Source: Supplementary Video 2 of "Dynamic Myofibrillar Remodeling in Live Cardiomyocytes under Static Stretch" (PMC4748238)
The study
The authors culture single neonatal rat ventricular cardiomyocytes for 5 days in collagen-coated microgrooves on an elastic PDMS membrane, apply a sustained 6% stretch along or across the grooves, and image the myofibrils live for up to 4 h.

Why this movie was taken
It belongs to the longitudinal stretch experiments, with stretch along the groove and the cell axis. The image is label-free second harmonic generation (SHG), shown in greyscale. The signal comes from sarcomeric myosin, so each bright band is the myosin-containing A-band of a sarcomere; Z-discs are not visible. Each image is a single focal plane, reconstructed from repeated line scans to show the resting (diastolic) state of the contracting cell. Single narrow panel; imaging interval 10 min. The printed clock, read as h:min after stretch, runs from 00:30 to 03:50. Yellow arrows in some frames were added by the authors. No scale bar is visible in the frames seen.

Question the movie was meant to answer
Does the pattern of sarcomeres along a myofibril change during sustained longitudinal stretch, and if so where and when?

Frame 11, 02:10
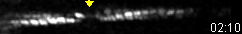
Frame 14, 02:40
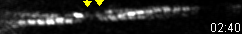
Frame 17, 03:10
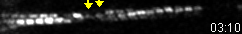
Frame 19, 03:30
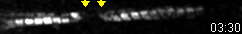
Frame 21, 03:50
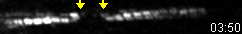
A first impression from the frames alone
Weak myosin in the gap sometimes forms a doublet at about half a sarcomere spacing. SEEN: in the close-ups, the first weak gap band is not always single. At 02:40 two faint columns lie about half a normal spacing apart. At 02:50 the signal is an arch. At 03:00 a compact spot has a fainter companion roughly halfway toward the second gap band, and at 03:20 the smear is elongated with a hint of two peaks. My notes counted only two gap bands. KNOWN: SHG double bands can come from myofibrils out of register within the focal volume, and A-band splitting has been proposed as a route to sarcomere division in growing fly flight muscle. INFERENCE: the doublet could be a thick-filament stack separating into two halves, two thin strands half a period out of register, or fluctuation in very weak signal. Each reading implies a different insertion mechanism.

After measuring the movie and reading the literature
Faint gap band looks double, as A-bands do
In one stretched heart cell, the faint myosin band in a myofibril break looks double in several frames, with halves about 1 micrometre apart, much like the two halves of ordinary single A-bands elsewhere in the same paper, so the doubling by itself is not evidence that a sarcomere is dividing.

Not testable here: whether the dip is an M-line, a Z-disc or a space between strands. There is no label and no z-stack, and only one gap in one cell.

A stretched neonatal heart cell loses myosin signal midway along a myofibril, and two weak A-bands then occupy the gap. The first reader saw that the first of them is sometimes double.

That is seen. A clear dip appears in 3 of 7 frames (14, 16, 17), and row-averaged profiles show two peaks in 14-16 and a shoulder in 17 and 18. Individual second peaks are no more prominent than background fluctuations, and frames 15 and 18 fail a harsh single-frame noise test. Taken together, however, the five frames beat that noise in all 150 simulations, assuming independent frames. The lobes sit 4.4-5.2 px, about 1 um, apart.

The inferred meaning is ordinary. A-bands in SHG are dark at the M-line, so one sarcomere can show two bright bands (PMC4676038; also PMC10215972). In Video 3, which has no break, all four thin bands measured show a similar dip, in 9 to 11 of 12 frames each, 4-6 px apart. Video 4 and Fig. 3B show doublets by eye. The gap pair is centred within 2 px of where one A-band belongs. Doublets therefore occur in this preparation without insertion.

Several measurements go against this reading. Neighbouring bands in the same movie rarely split: 1 of 7 frames for the second gap band, 2 of 7 for the flank. The lobes are unequal, and the second is lower in 5 of 5 frames. Two staggered strands, or the illusory SHG curvature they produce, therefore remain a serious rival; the authors' unpublished planes 2 um away could decide.

Division is weakly supported. One-dimensional fits do give closer lobes in frames 12 and 13 (2.2 and 3.4 px) than from frame 14 on. But spacing is then flat, gap signal does not rise, no third band appears and the site breaks at 03:30, unlike fly muscle, where the two myosin peaks move apart and a new Z-disc forms (PMC12239948). After the break two faint spots lie farther apart; tearing of the A-band is conceivable but the track fades between frames.

The source paper describes insertion and re-breakage, and Figs 3, 4 and 5 show doublets without comment. The observation holds; that it discriminates insertion mechanisms is not supported.

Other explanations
(1) Two thin strands out of register, or the SHG vernier artefact they cause (about 27%): for, second lobe lower in 5 of 5 frames, slanted double-stranded neighbours, arch in frame 15, and illusory SHG bifurcation between staggered sarcomeres is documented. Against: no separate second row of bands is resolved in the gap. Deciding test (planes at plus and minus 2 um, recorded but unpublished) cannot be run. (2) Noise alone (about 5%): for, single-frame prominences are noise-sized and frames 15 and 18 fail harsh noise; against, the joint test, 0 of 150. (3) Dividing thick-filament stack (about 5%): for, 1D fitted spacing rises 2.2, 3.4, 4.1 px over frames 12-14. Against: it is then flat through frame 18, gap signal does not grow (422, 425, 393, 474, 422, 429, 256), no third gap band appears, and the site breaks at 03:30. A Z-disc label would be needed. (4) A weak A-band tearing near its middle at the second break (about 3%): see novel case.

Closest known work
Nearest: PMC4676038 (opened): SHG absent at the M-line gives two bands per sarcomere, and staggered sarcomeres give illusory curved or bifurcated SHG. Same optics; zebrafish skeletal muscle, no break. What is left as new is only that such a doublet is seen in a weak band at a mid-myofibril gap, once. PMC10215972 (opened): sarcomeres may appear double- or single-peaked in SHG; no insertion. PMC12239948 (opened): growing fly muscle sarcomeres divide by segregating myosin stacks, two myosin peaks at 2.4-2.6 um sarcomere length, then a central Z-disc; here there is no sustained separation and no Z-disc marker. PMC7781594 (opened): A-bands split in titin-cleaved contracting fibres; a lead only for the tearing reading. PMC4748238: source, opened.

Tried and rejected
Noise-only: single-frame tests were mixed, the joint test rejects it at 0 of 150. Sustained growth of lobe separation: absent in frames 14-18, though frames 12-13 fit closer lobes. Using the row-dip detector over the whole main movie as a negative control failed, since it fires on neighbouring bands and overlapping strands; restricted to the second gap band and flank it gives 1 and 2 of 7. Video 4 counts from that detector were discarded because it caught the printed clock. Arrow overlay: tips end at about row 8, lobes lie at rows 13-18.

